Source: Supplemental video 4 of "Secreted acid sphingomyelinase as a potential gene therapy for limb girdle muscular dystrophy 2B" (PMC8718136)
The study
LGMD2B muscle cells lack dysferlin and secrete less acid sphingomyelinase (ASM), an enzyme that converts plasma membrane sphingomyelin to ceramide. The authors add purified human ASM (hASM) to cultured myoblasts and test its effect on membrane repair, vesicle shedding and several endocytic routes; they also test an hASM gene therapy vector in mice.

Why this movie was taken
It belongs to the assay of the CLIC/GEEC (clathrin-independent carrier) route, in the hASM-treated condition, as the opening title card says. A live myoblast expresses GPI-GFP (shown in white), a membrane-anchored reporter used to mark this route. The methods describe a confocal plane through the middle of the cell body, one frame per minute, with hASM (6 U/L in the matching figure) added after the second image. The printed clock reads 00:27:00 at the end, apparently 27 min. Scale bar 10 µm. Probably a mouse C2C12 myoblast, but human myoblasts were also filmed and the file does not say which.

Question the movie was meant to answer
How does the GPI-GFP signal at the cell surface and inside the cell behave over time when hASM is added?

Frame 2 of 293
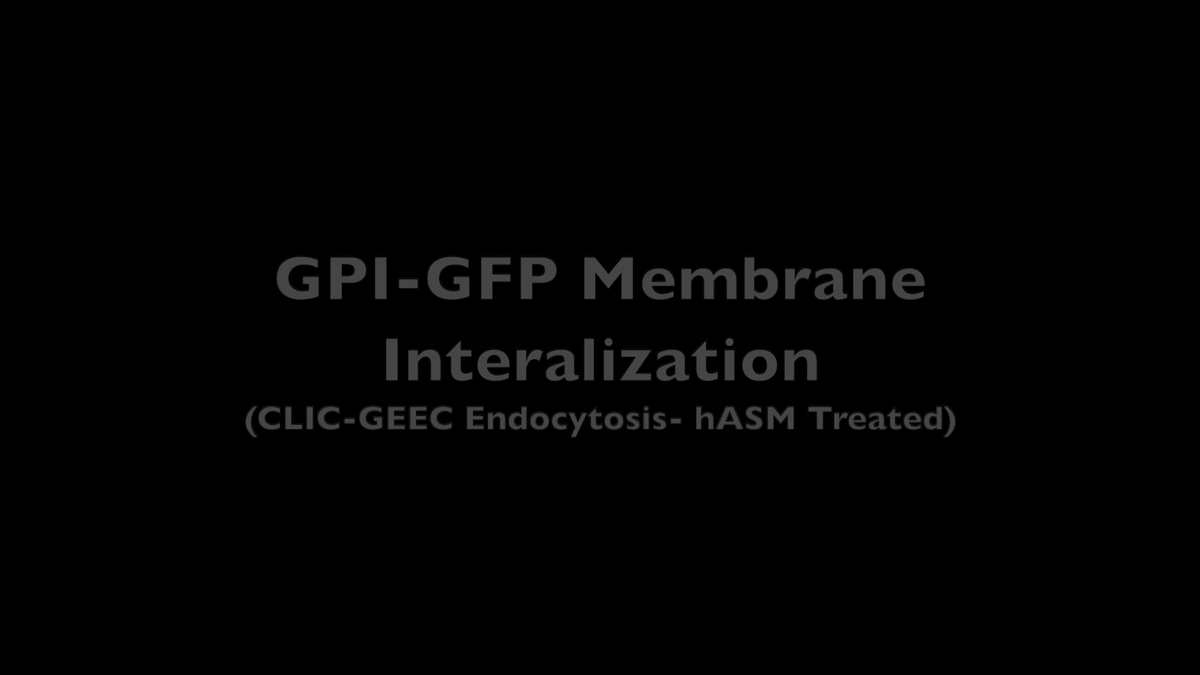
The system is a living myoblast whose plasma membrane carries GPI-GFP, a fluorescent protein held only in the outer leaflet by a glycolipid anchor. With no cytoplasmic tail, it cannot bind clathrin adaptors directly. In several other cell types, GPI-anchored proteins have been followed into CLIC/GEEC uptake, in which tubular carriers about 40 nm wide, linked to Cdc42 and GRAF1, bud from the surface and mature into early endosomal compartments (PMC2726289). The share taken by this route is disputed: one study found GPI-anchored proteins entering mainly through clathrin-coated pits (PMC4185422). Some carriers recycle, so surface signal reflects a balance of uptake, return and new delivery from the Golgi.

The experiment adds hASM to that balance. The enzyme cuts outer-leaflet sphingomyelin, a lipid that associates with cholesterol and GPI-anchored proteins, into ceramide, which has a small headgroup, clusters into domains and can favour inward bending. The added enzyme could therefore speed carrier formation, moving signal from the cell edge into internal spots; shedding of membrane vesicles would also dim the edge, but without filling the interior. GFP in the secretory pathway could light the interior too, so the starting distribution matters.

No cell is visible yet: the frame holds only the title card naming GPI-GFP internalization and hASM treatment, so the myoblast's baseline state cannot be judged.

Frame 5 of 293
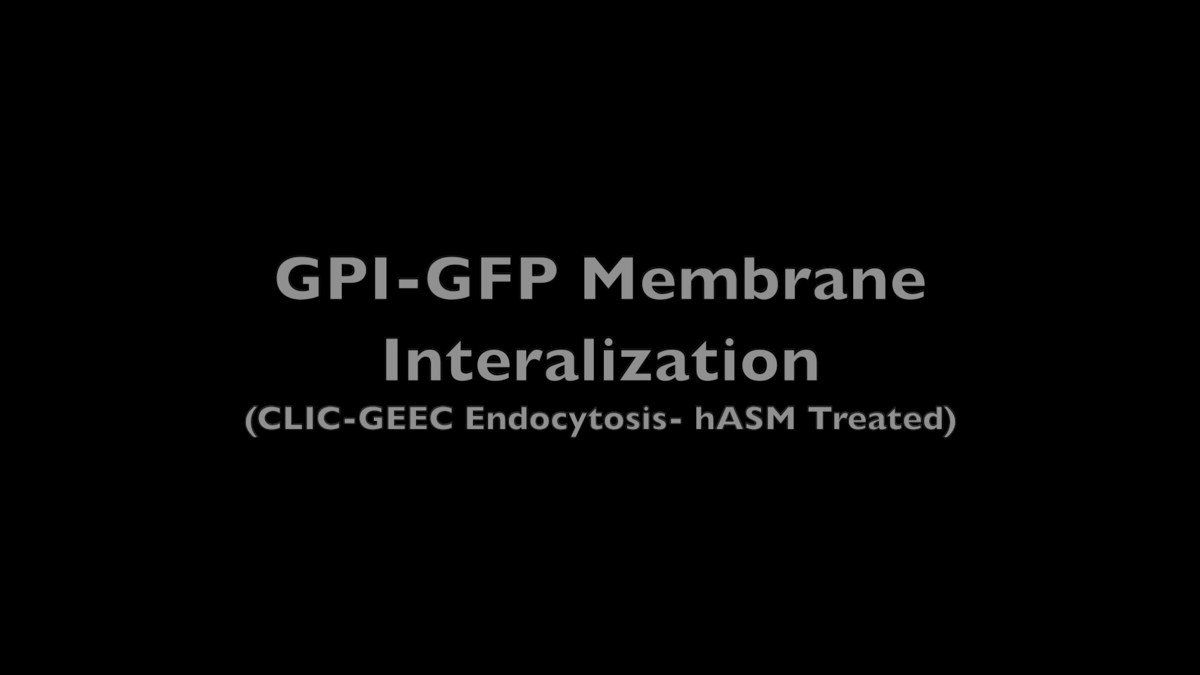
The myoblast is still not in view, so this interval says nothing about its GPI-GFP: only the title card has brightened, and that is the lettering fading in, not a change in reporter signal. The cell's baseline, meaning how much GPI-GFP sits at its edge and how much already lies inside, remains unknown.

That baseline will be short when it comes. With hASM added after the second image at one image per minute, only about two images show the untreated cell, enough to record where the reporter starts but too few to measure how fast the myoblast internalizes it unaided. Any later shift from edge to interior will therefore show what happens after the enzyme arrives, while attributing it to hASM will depend on comparison with untreated cells, since constitutive uptake and photobleaching would continue in either case.

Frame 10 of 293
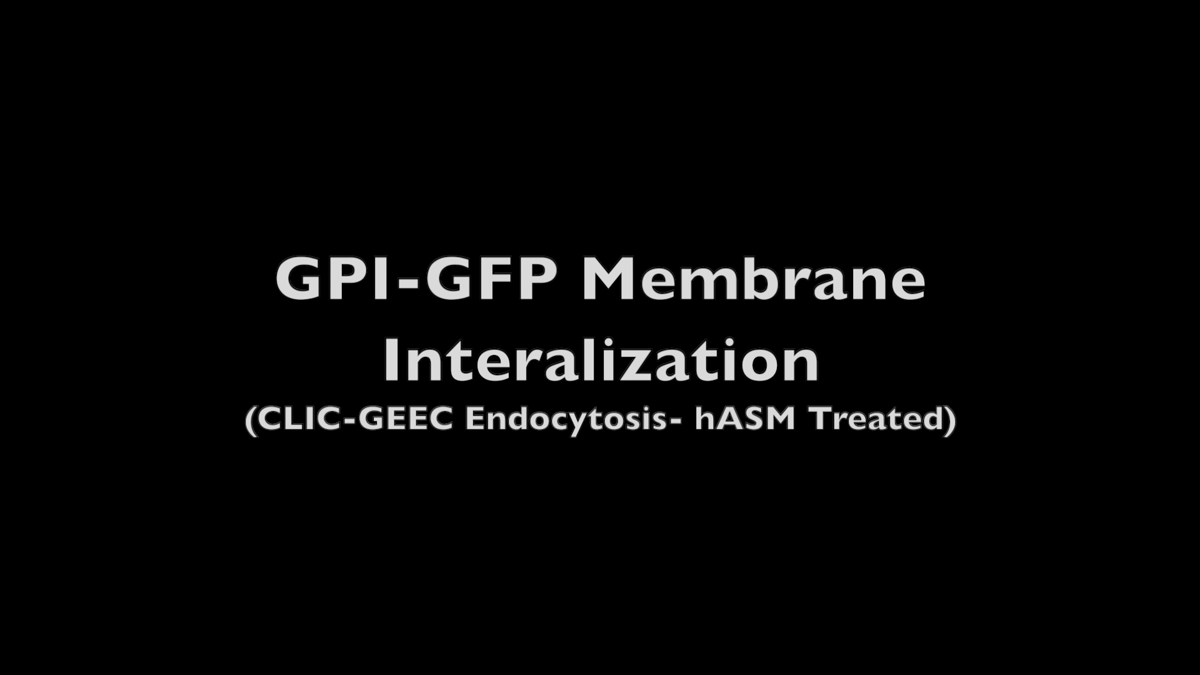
The myoblast has still not appeared, so its membrane traffic remains unobserved: the title card is only finishing its fade-in, and no experimental time has passed.

One limit of the reporter is worth settling before the cell comes into view. GPI-GFP marks where the anchored protein sits, not the carrier that brought it there. A single CLIC carrier is, from other work, well under the resolution of a confocal microscope in at least one dimension, and its machinery assembles and cuts it free within about a minute (PMC5943408), so imaging once a minute will probably miss individual budding events. What the myoblast can show is their sum: reporter building up in larger endosomal compartments while the surface pool falls. Internal spots alone would not prove the CLIC/GEEC route either. GPI-anchored proteins can enter by other routes, and in C2C12 myotubes a bacterial sphingomyelinase increased caveolae-like vesicles (PMC3776555); assignment rests on the choice of marker and on other experiments.

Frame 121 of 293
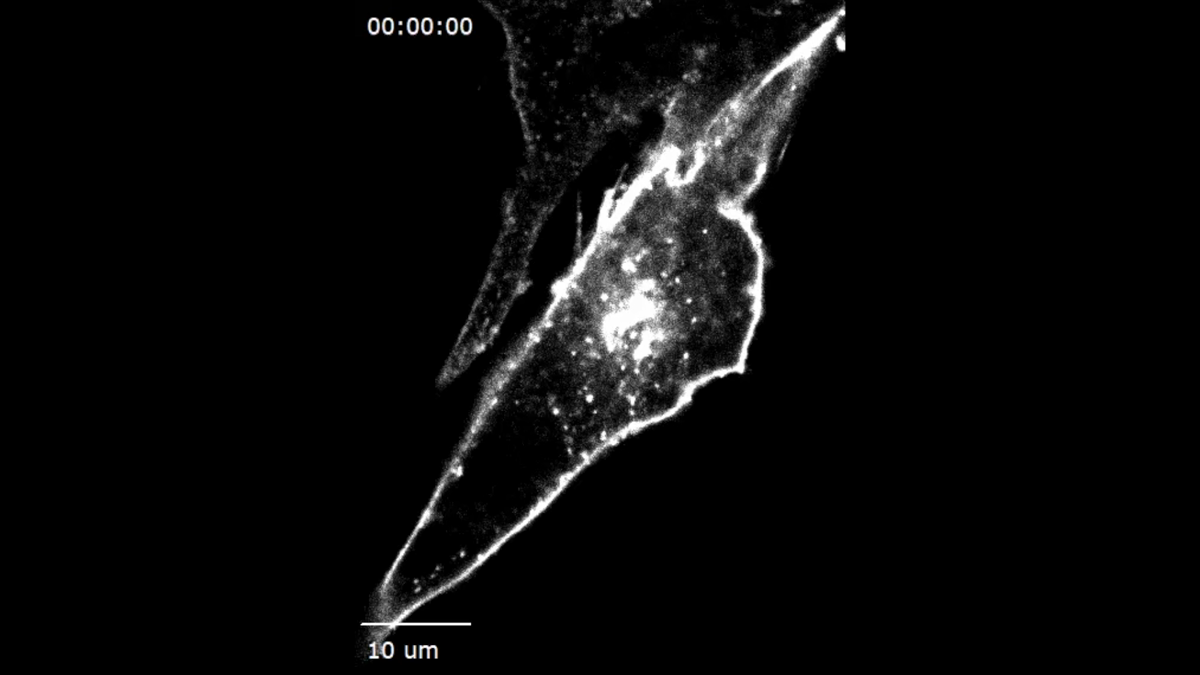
Before hASM arrives, the myoblast already holds GPI-GFP in two main pools. Most outlines the plasma membrane as a nearly continuous bright rim, extending into folds and thin protrusions on the side facing a dimmer neighbour, which probably expresses less reporter. The rest forms a compact cluster deep in the cell body, with separate puncta around it and a few near the tapered end. The clock reads zero, so by the stated protocol this is untreated membrane traffic.

The cluster is probably Golgi carrying newly made reporter, perhaps mixed with recycling endosomes, which often gather in the same region; one marker cannot separate them. The puncta could be endosomes from constitutive uptake or carriers heading outward. Internal signal alone therefore cannot demonstrate an hASM effect: the useful change would be new puncta as the rim dims. Both rim and cluster look close to display saturation, so modest early losses or gains there could be hidden.

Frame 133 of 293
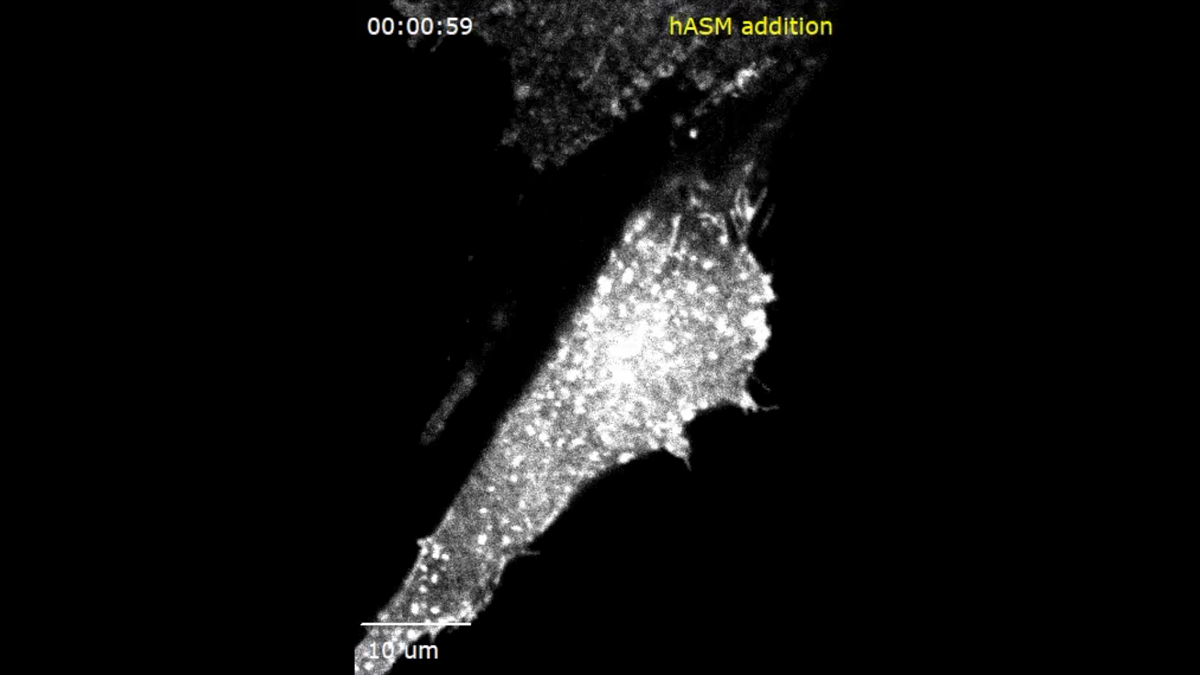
The myoblast now seems to be sampled through a different layer, so this one-minute change cannot yet be read as GPI-GFP uptake. The bright rim has given way to an even sheet of reporter studded with puncta from end to end, with short, thin protrusions at the margin. That pattern fits a plane grazing the plasma membrane, with some puncta perhaps surface folds or microvilli seen end-on and others endosomes just beneath. The dimmer neighbour changes too: its long process almost vanishes while its body becomes speckled. A focus shift, probably from handling the dish, explains both cells better than trafficking does.

Timing supports this: hASM is only being added around this image, leaving it little time to act. Rapid ceramide-driven uptake remains possible, but would need to persist once the mid-cell plane returns. My earlier count of two baseline images was too generous; only the first shows an untreated mid-cell section.

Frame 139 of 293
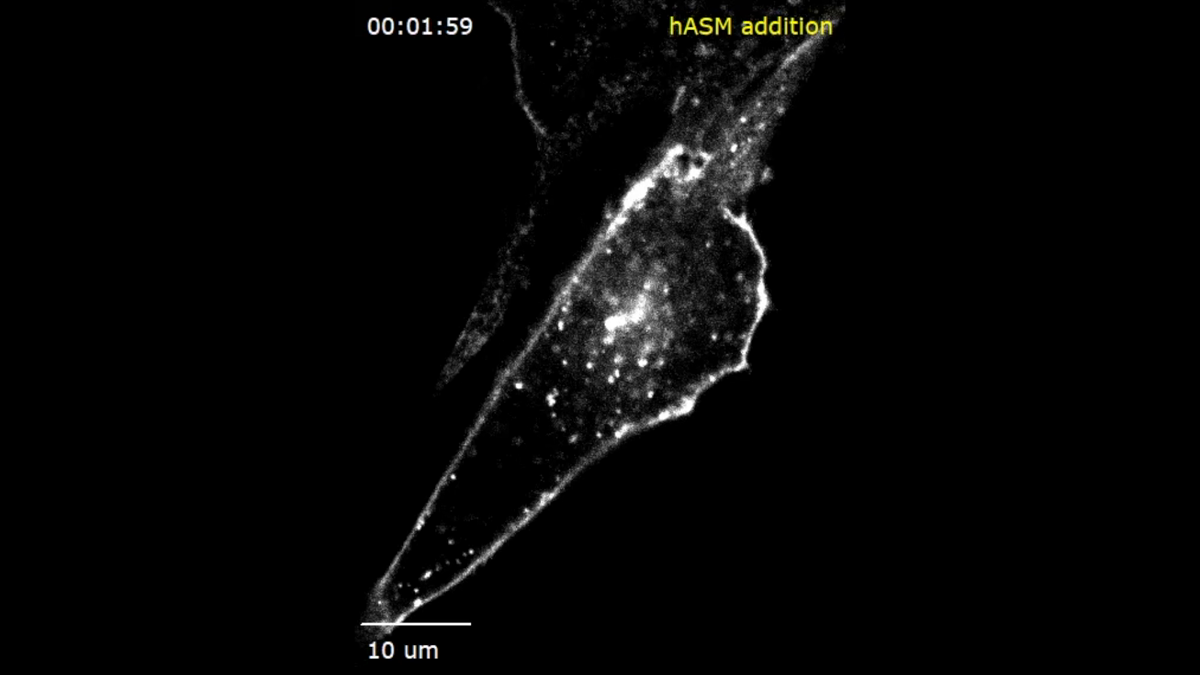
The myoblast again shows most of its in-plane GPI-GFP at the plasma membrane about a minute after hASM addition, but the signal is clearly weaker than at baseline. With the section back through the cell body, the reporter traces a rim around a darker interior, and the neighbour regains an edge too. Uptake would not undo itself this way in both cells, so the previous sheet was membrane seen in a grazing plane, and the apparent burst of spots has not persisted.

The rim is some 40-55% dimmer than at 0 min, and the deep cluster and the neighbour have lost about 40% as well. Loss from every pool at once suggests a changed depth or bleaching, with uptake as only a possible contributor. The cluster remains, now a short bent bar, as expected for Golgi or recycling membranes. Discrete puncta lie between it and the tapered tip, some close to the rim; these are probably endosomes or outbound carriers, but puncta were present before enzyme. Small loops at the upper end, with dark centres, could be membrane folds or forming large vesicles.

Ceramide production may have begun, but a small gain in uptake cannot be claimed. This image is the more useful early reference for what follows.

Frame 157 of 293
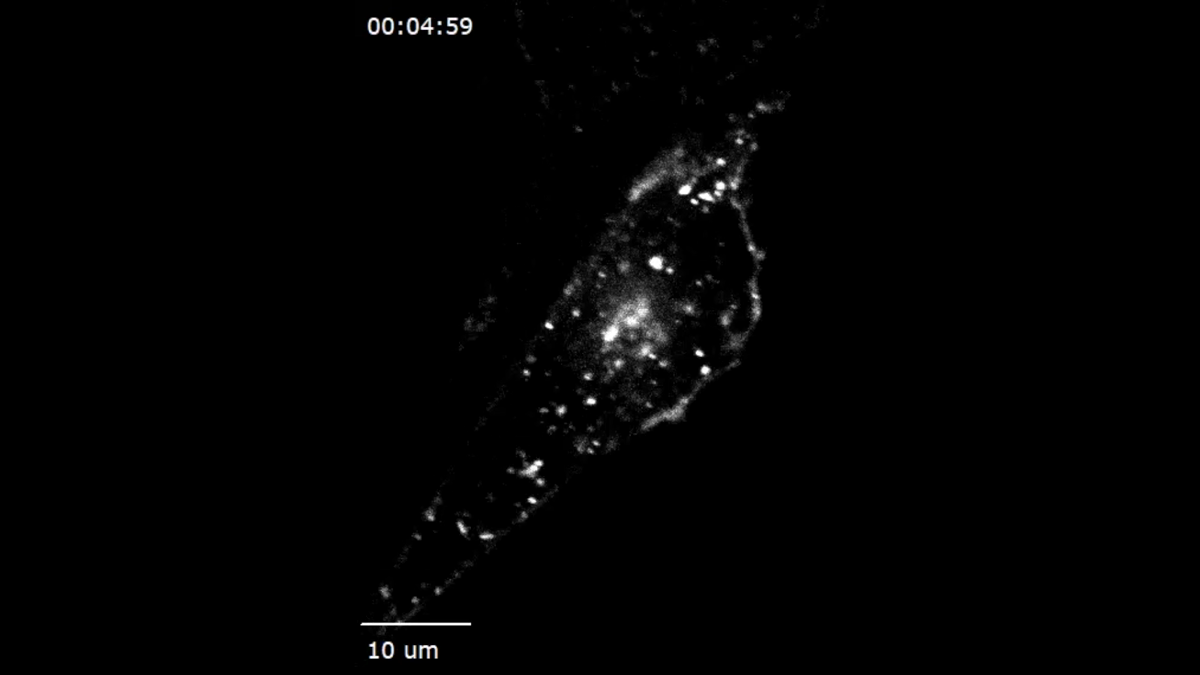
The myoblast is now losing GPI-GFP from its surface while what remains inside concentrates in discrete compartments, a redistribution expected if uptake outpaces return. Between 2 and 5 min the rim loses about 70% of its signal along the bulging side of the cell body and about 90% along the tapered end, where only a broken trace is left; the thickest folds persist. Puncta do not become more numerous, but the largest grow brighter, so their summed signal rises by roughly half. Some are about 1 µm across, too big for single CLIC carriers and so probably endosomes where several have merged. The looped membrane at the upper end gives way to a group of bright puncta, perhaps as folds are internalized, though the transition is not resolved.

Ceramide made by hASM could promote this inward budding. The gain in puncta is much smaller than the loss at the edge, however: total signal from the cell in this plane falls by more than half. Uniform bleaching would not brighten puncta, but bleaching or focal drift may contribute, since the neighbour also fades. Shedding could remove surface reporter too, and acidification of the medium, if it occurred, would dim exposed GFP. The deep cluster persists, though fainter and more fragmented, so some puncta may derive from it.

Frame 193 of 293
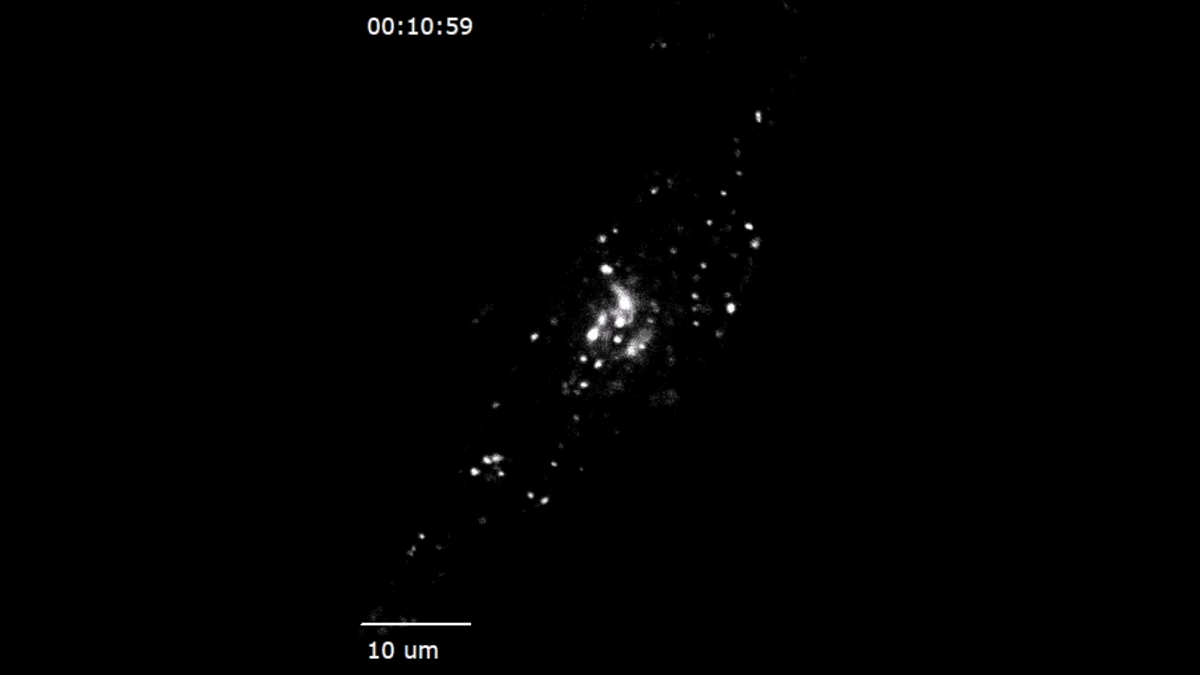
The myoblast all but empties its visible surface of GPI-GFP over these six minutes, while the deep compartment loses little. The rim thins to a faint, broken trace by about 8 min and is reduced to scattered spots by 9-10 min. Uniform bleaching would dim both pools, so this selective loss favours net uptake. Focal drift alone is an unlikely cause, because the membrane sheet seen when the focus shifted at 1 min does not reappear. Shedding or quenching of exposed GFP could still spare the interior, and a thin remaining surface pool could lie below the display's black level.

Internal membranes reorganize too. Puncta fill the cytoplasm at first, then fall to about half as many, and a group in the tapered process gathers by 9-10 min before loosening. Motor-driven endosome movement is likely, but tracks cannot be followed at this frame rate. The deep cluster resolves into bright bars and dots, perhaps because incoming reporter reaches recycling or Golgi membranes, although it shows no lasting gain in signal: it brightens briefly near 6 min and then settles slightly below its earlier level. Fewer late puncta mean the surface loss is not fully accounted for by visible endosomes: fusion, movement out of plane, bleaching or shedding may explain the rest.

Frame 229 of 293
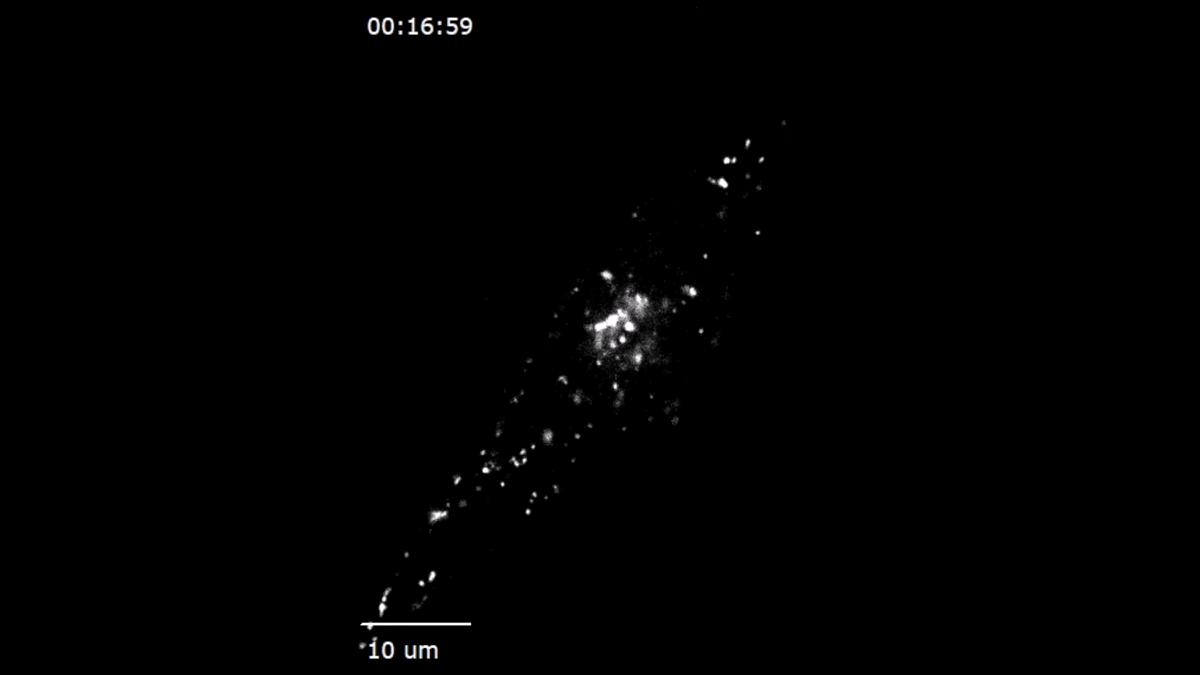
The myoblast has moved from clearing its surface to shuffling internal GPI-GFP among compartments. The continuous rim does not return between 11 and 17 min, so any recycling or Golgi delivery is not visibly refilling the surface. The puncta remain bright, which argues against bleaching as the main reason for the rim's loss. The GFP sits inside the endosomal lumen and dims in strong acid, so these are probably early or recycling endosomes rather than lysosomes.

Endosomes regroup from minute to minute: a dense clump forms in the tapered process around 13–14 min, and bright puncta later extend to its tip, while others gather at the opposite end. Transport along microtubules probably contributes, but local arrival from the membrane or from other planes is equally possible. The deep cluster stays in place as its bars break into dots and partly rejoin, as expected of a dynamic recycling or Golgi hub. The late thinning of puncta I noted did not continue; the process is now well populated.

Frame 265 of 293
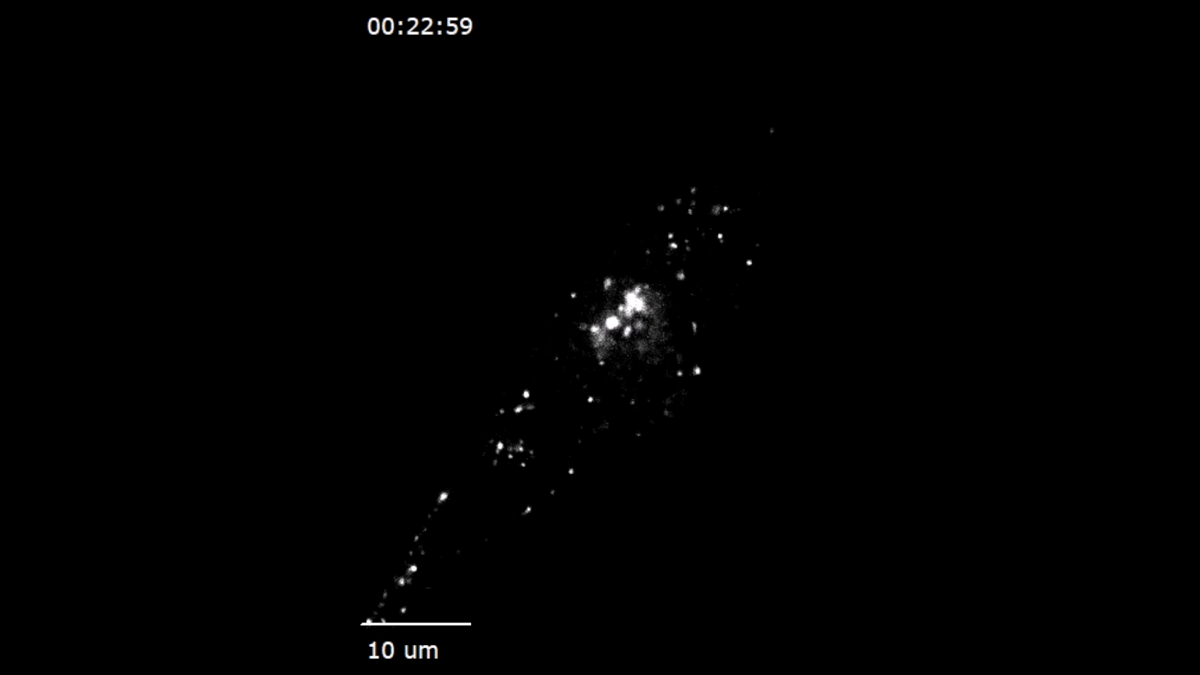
The myoblast holds its redistributed state: surface GPI-GFP does not return between 17 and 23 min, so uptake, shedding or blocked delivery still outweighs refilling, while the deep compartment consolidates. At 17-18 min this compartment still contains short bars and many dots; by 19 min most of its signal lies in a few bodies, one rounded and about 1.3 µm across beside a clump of about 2 µm, and these stay in place through 23 min. Unlike the earlier breaking and rejoining, this change lasts. The compartment gains no lasting brightness as it happens, which fits its own membranes regrouping better than a new wave of arriving reporter. Endosomes may be fusing in a recycling hub, or Golgi elements may be rounding up or turning in the plane.

Peripheral endosomes remain mobile and probably ride microtubules. They gather along one flank of the cell body near 21 min, then thin out there, and by 23 min some form a line along the tapered process, though leftover membrane spots could produce the same line. Puncta look somewhat sparser at the end, but counts vary too much each minute to show net delivery to the center.

